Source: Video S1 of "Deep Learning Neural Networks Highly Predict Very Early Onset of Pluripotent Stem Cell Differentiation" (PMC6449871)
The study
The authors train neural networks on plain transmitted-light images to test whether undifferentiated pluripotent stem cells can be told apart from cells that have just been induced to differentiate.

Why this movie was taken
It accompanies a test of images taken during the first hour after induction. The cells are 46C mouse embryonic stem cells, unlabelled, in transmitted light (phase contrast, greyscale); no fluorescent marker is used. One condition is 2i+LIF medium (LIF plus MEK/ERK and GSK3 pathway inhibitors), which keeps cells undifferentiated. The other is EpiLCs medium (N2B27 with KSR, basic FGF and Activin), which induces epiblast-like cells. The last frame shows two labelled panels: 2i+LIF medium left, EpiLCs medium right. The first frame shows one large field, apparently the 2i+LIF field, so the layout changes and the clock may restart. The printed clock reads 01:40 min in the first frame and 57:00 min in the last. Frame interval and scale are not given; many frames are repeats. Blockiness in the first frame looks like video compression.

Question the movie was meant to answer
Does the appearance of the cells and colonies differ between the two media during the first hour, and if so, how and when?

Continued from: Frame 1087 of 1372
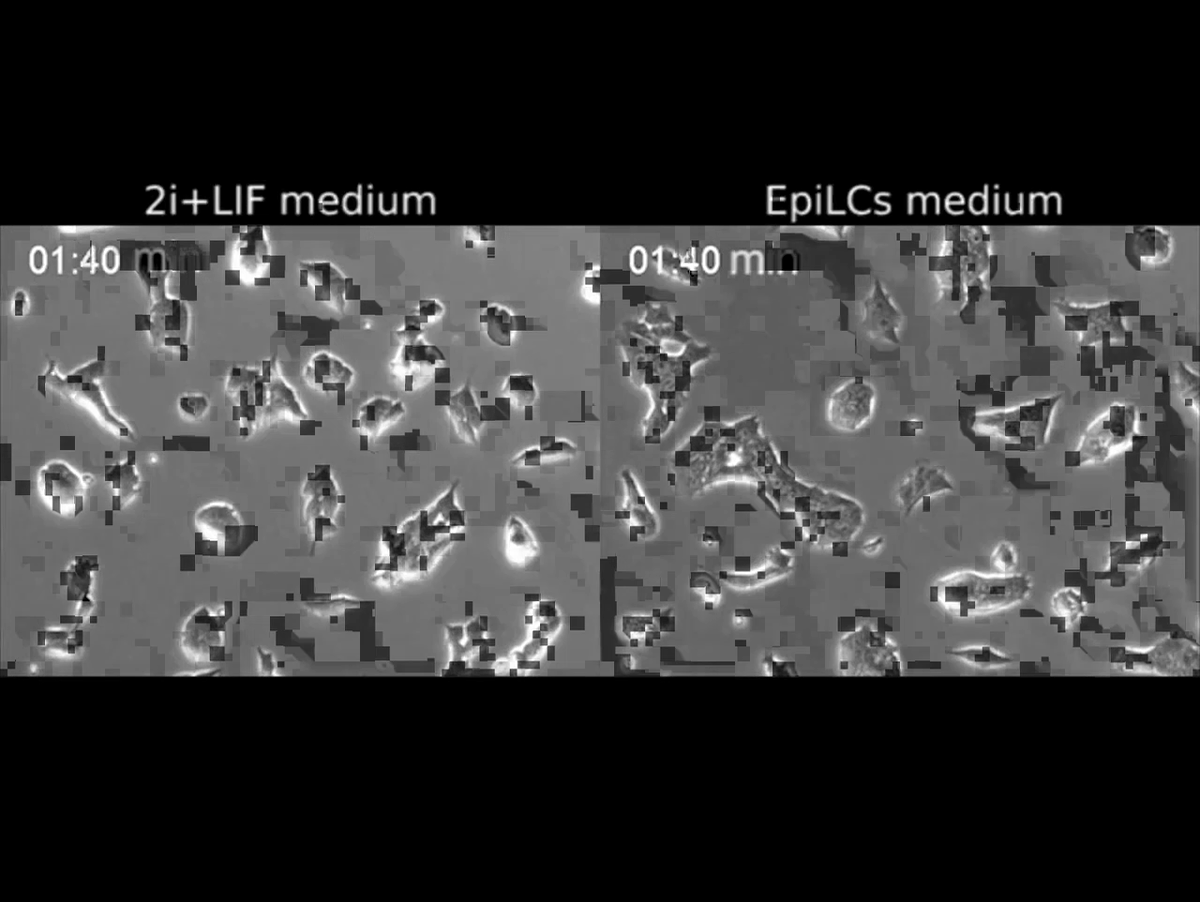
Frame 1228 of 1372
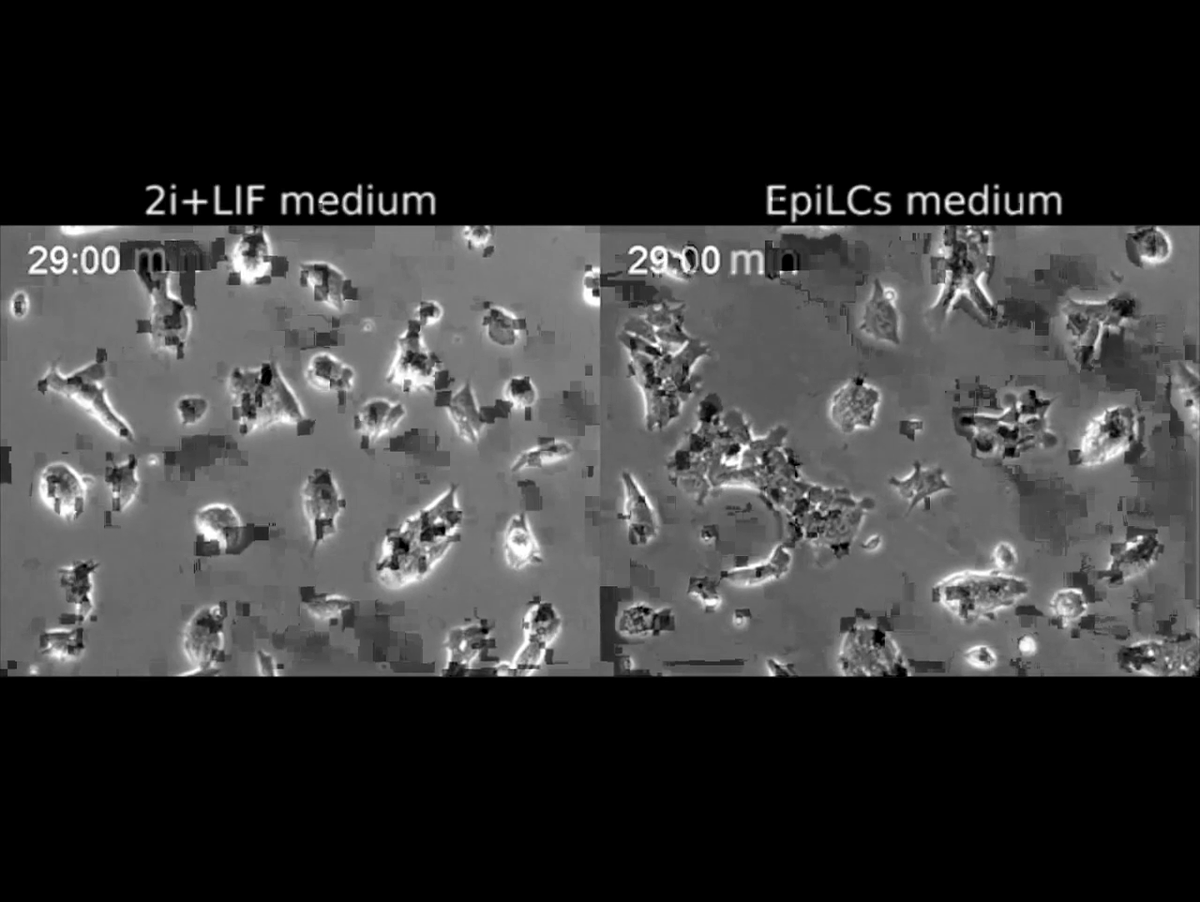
The EpiLCs-medium cells diverge from the 2i+LIF cells at matched clock times, and they do so in stages. By about 11 minutes the top cluster splays its base, the upper-right cluster sends processes downward, and the fan-shaped group near the centre starts becoming multi-pointed. The central rounded cluster goes from one corner to several small lobes by about 20 minutes. The wedge stays largely taut until then, and by 29 minutes lobes have broken up its outline.

This stagger fits a shared protrusive drive, probably Rac-dependent actin assembly, that overcomes cortical tension and adhesion at different times in each group. The upper-right round cell and the oval clusters have barely responded. The bottom spindle draws in its tails from about 23 minutes and rounds, so it retracts rather than spreads.

In 2i+LIF, cells mostly keep their outlines, and the large elongated cluster becomes smoother; the pear-shaped cell beside it is the exception, growing flatter and angular. Starting differences therefore do not explain the whole contrast, although this replay adds no replication and cannot separate FGF or ERK from other medium effects.

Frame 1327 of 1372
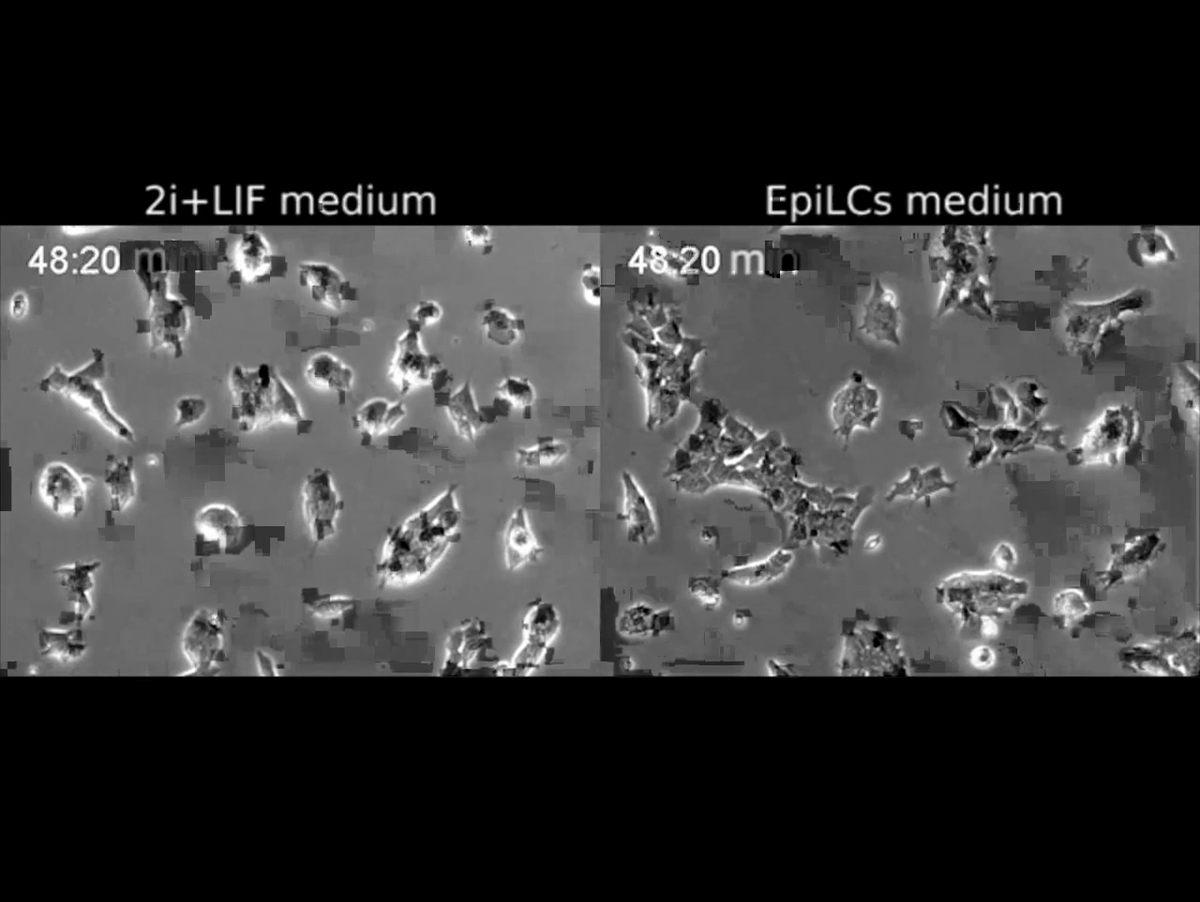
Some EpiLCs-medium groups move from protruding on many sides to pulling along fewer axes. The multi-pointed group near the centre, which contains at least two cells, stretches into a longer form by 48:20, and the upper-right cluster lengthens its outward arm while its downward process shrinks. This could be polarisation, as anchored protrusions persist and actomyosin retracts the others, or cells sliding past one another within the group. The top cluster's legs persist past 40 minutes, then shorten, so the drive I proposed must include retraction as well as protrusion.

Contacts change in both directions. Cells in the former wedge spread apart, with one extending toward its oval neighbour, whereas the long bent cluster merges with the one above and its internal gap narrows. Even the slow central rounded cluster grows points below.

A bright round cell shifts to the lower oval cluster within about 6 minutes and stays there, probably by passive drift and capture rather than crawling.

In 2i+LIF, most outlines barely change, so the divergence widens, although this remains the same pair of fields.

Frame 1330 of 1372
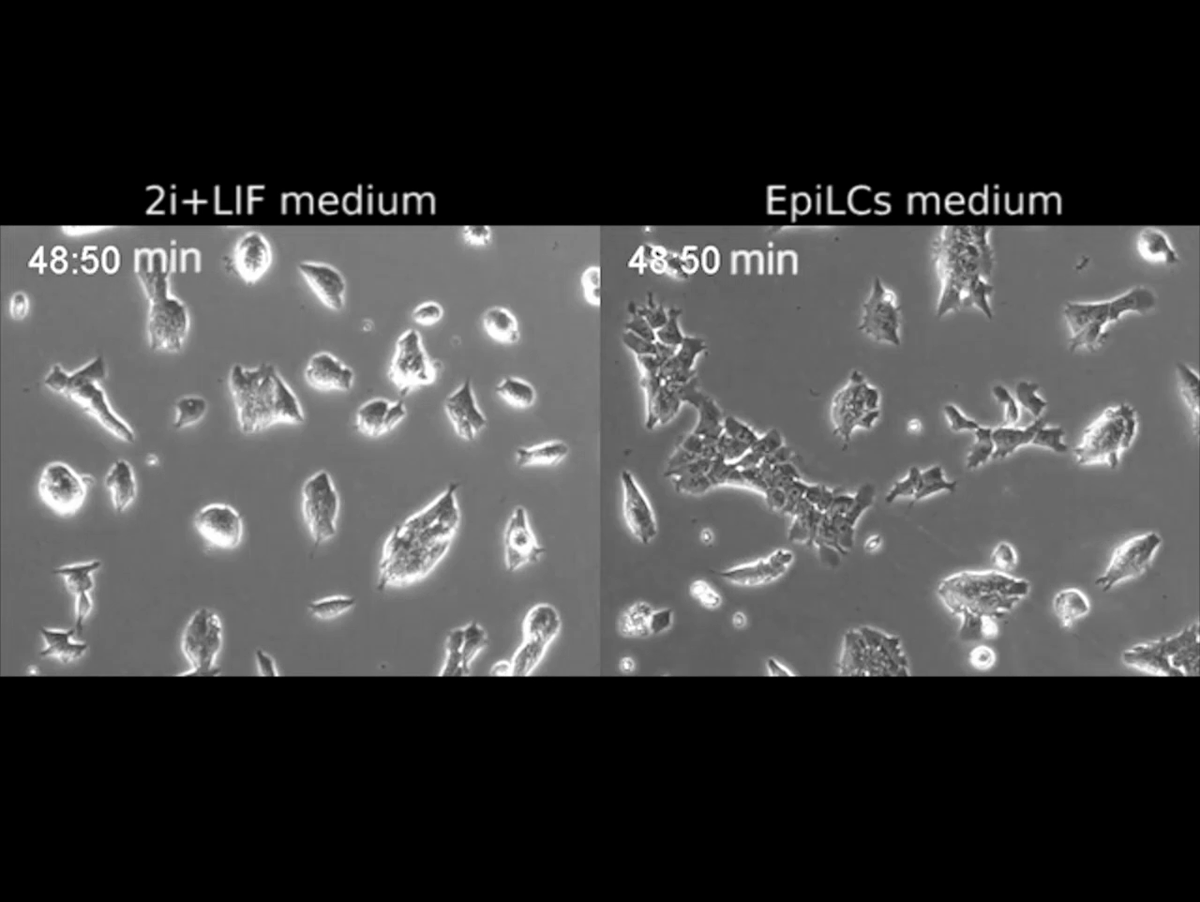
The cells barely move in these 30 seconds, but compression clears, giving a sharp matched comparison: the two populations now balance adhesion and tension differently. In 2i+LIF, the large elongated cluster keeps a continuous, haloed margin with blurred internal boundaries, as expected when E-cadherin contacts and cortical actomyosin hold a thick group together. In EpiLCs medium, the long bent cluster shows individually outlined cells and many small, phase-dark lobes, suggesting flatter cells that protrude while still joined. The former wedge is an open chain of cells linked by narrow bridges, probably junctions under pull.

The 00:30 view makes this a change and not only a contrast: the long cluster, the wedge and the central rounded cluster began with smooth margins and no lobes, while the 2i+LIF outlines are much as they started. Cell outlines at 00:30 and now overlap by about 82% in 2i+LIF and 64% in EpiLCs medium. Internal boundaries are weaker evidence, because the EpiLCs field came into sharper focus at about 20 minutes.

The populations still overlap. The oval clusters and spindles in EpiLCs medium stay haloed, while 2i+LIF cells keep spikes, a tail and the bridge to the small pair. The change follows the medium change, which does not show that induction caused it.

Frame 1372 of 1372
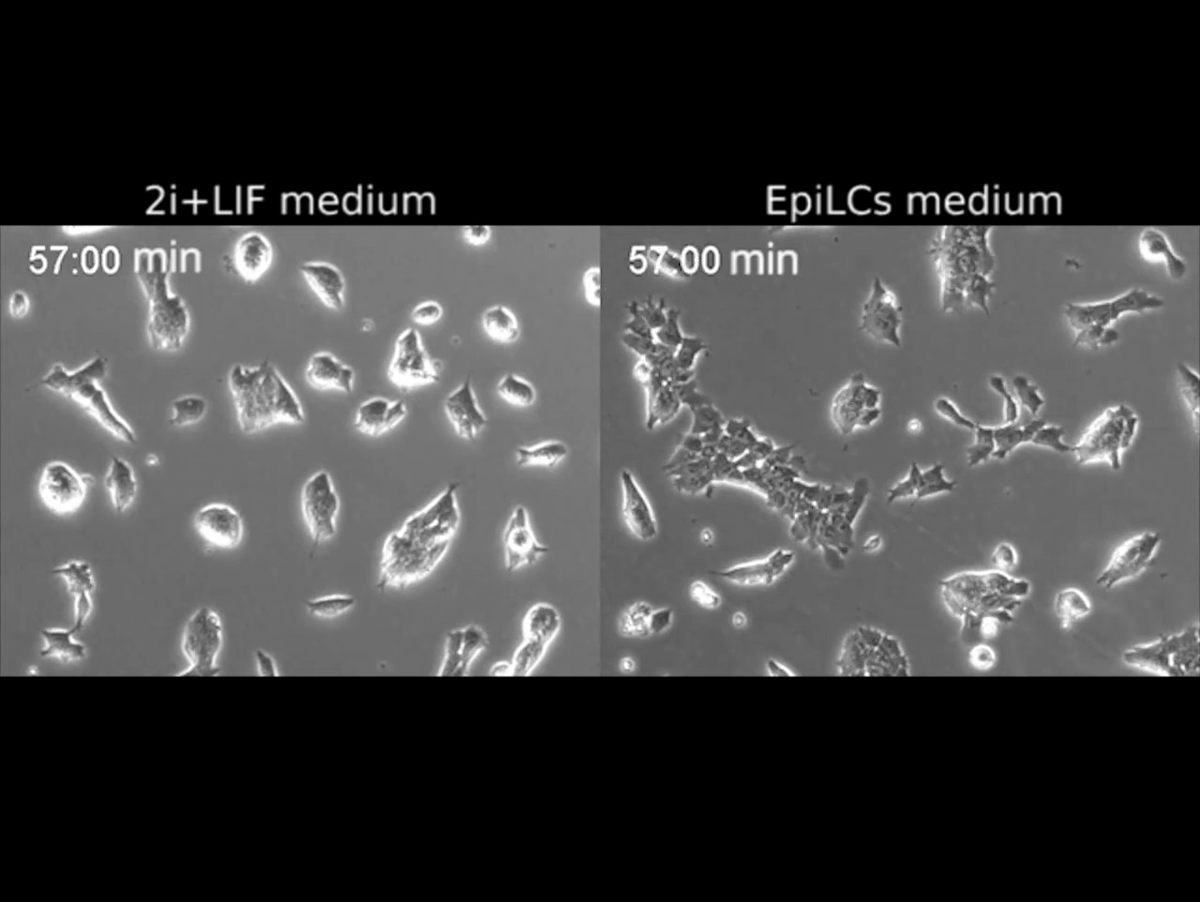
The EpiLCs-medium cells end the hour still remodelling, with protrusion and retraction now acting together. In the former wedge, the left outer cell draws out until a rounded end trails a thin neck, while the rightmost cell extends to its oval neighbour and appears to touch it. Probably actomyosin contraction thins each neck while adhesions and junctions hold at its ends. The upper-right round cell also becomes dumbbell-shaped, and the lower oval cluster opens further on one side. One cell on the flank of the upper-left cluster rounds up brightly from about 52 minutes, perhaps before mitosis or shedding. Meanwhile the top cluster's legs shorten and the central rounded cluster loses its lower point. The small central group stays multi-pointed.

In 2i+LIF, the bridge to the small pair is lost and a few small cells change shape, but most outlines persist. Over the whole sequence, from 00:30 to 57:00, cell outlines overlap with their starting positions by about 78% in 2i+LIF and 57% in EpiLCs medium.

The two media therefore diverge visibly, from minutes onward and most clearly after about 20 minutes. Motility and contact remodelling change, probably upstream of any identity switch, but one pair of fields with different starting shapes cannot establish the cause.

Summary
Pluripotent stem cells set their shape by balancing actin-driven protrusion, actomyosin tension, and adhesion to substrate and neighbours. In 2i+LIF, with MEK/ERK and GSK3 inhibited, this balance fluctuates locally through the hour. Spikes and tails come and go, one bridge between clusters forms by about 48 minutes and is lost between about 52 and 54:40, and a few cells flatten or elongate, but most outlines and positions persist.

In EpiLCs medium some groups start larger and flatter, but nearly all margins are smooth at 00:30 and show no response by 01:10. Margins push out from about 4 to 5 minutes, and broad phase-dark lobes are clear at 08:40. From about 20 minutes the wedge-shaped cluster opens, forming a radiating star by 36:10 and a chain of thinly linked cells by 57:00. The long bent cluster instead joins its neighbour by about 44 minutes, and some protrusions retract. Rac-dependent actin assembly and junction remodelling probably drive this, downstream of FGF, released ERK, released GSK3 or insulin; in other work, removing the GSK3 inhibitor, not the MEK inhibitor, lowered membrane tension in these cells (PMC7875115). Identity was not measured.

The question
The movie answers largely for this pair of fields. Appearance diverges within the hour: cells in EpiLCs medium form flat lobes and loosen or rearrange their contacts, whereas most in 2i+LIF keep compact, haloed outlines. Outlines at 57:00 overlap those at 00:30 by about 78% in 2i+LIF and 57% in EpiLCs medium. The lobes are clear by 08:40 (frame 754), group opening by 36:10 (frame 895), and the matched contrast in frames 1228, 1330 and 1372.

A clear view at 00:30 shows that most lobes are new, so onset lies between 00:30 and 08:40, probably at 4 to 5 minutes. The fields also differ in grouping and flatness from the start (frame 1087), some cells overlap in appearance, and the side-by-side section replays the same two fields. The EpiLCs field sharpens abruptly near 20 minutes, so crisper internal boundaries after that are weaker evidence than outlines. Whether induction, rather than other effects of the medium or its exchange, causes the divergence remains open; the 2i+LIF title mentions no medium change.

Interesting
1. The early lobes at 08:40 are often rounded, as blebs are, and intense blebbing precedes spreading when these cells leave the naive state in other work (PMC7875115). But several last beyond 10 minutes, turn ragged, and one is followed by its cell body, whereas blebs usually retract within one or two minutes (PMC4632591). I am confident of the persistence and favour actin-filled lobes. Imaging F-actin and membrane at high speed, with Arp2/3 or ROCK inhibitors, would settle it.

2. Contacts loosen in the former wedge while two large clusters merge. This could mean junctions turn over faster rather than simply weaken, with group size and geometry deciding the outcome. I am confident of both events, though each is a single example. E-cadherin imaging on micropatterned groups, with the MEK or the GSK3 inhibitor retained singly, would test it.

3. Responses are staggered: the wedge opens from 20 minutes, the upper-right round cell grows a foot from about 46, and the bottom spindle draws in from about 23 and rounds up. Prior adhesion could set responsiveness, or ERK could activate unevenly, since its pulses differ between single cells in other work (PMC8918804). I am moderately confident of the stagger. An ERK reporter tracked with spread area, across different substrate coatings, would distinguish these.

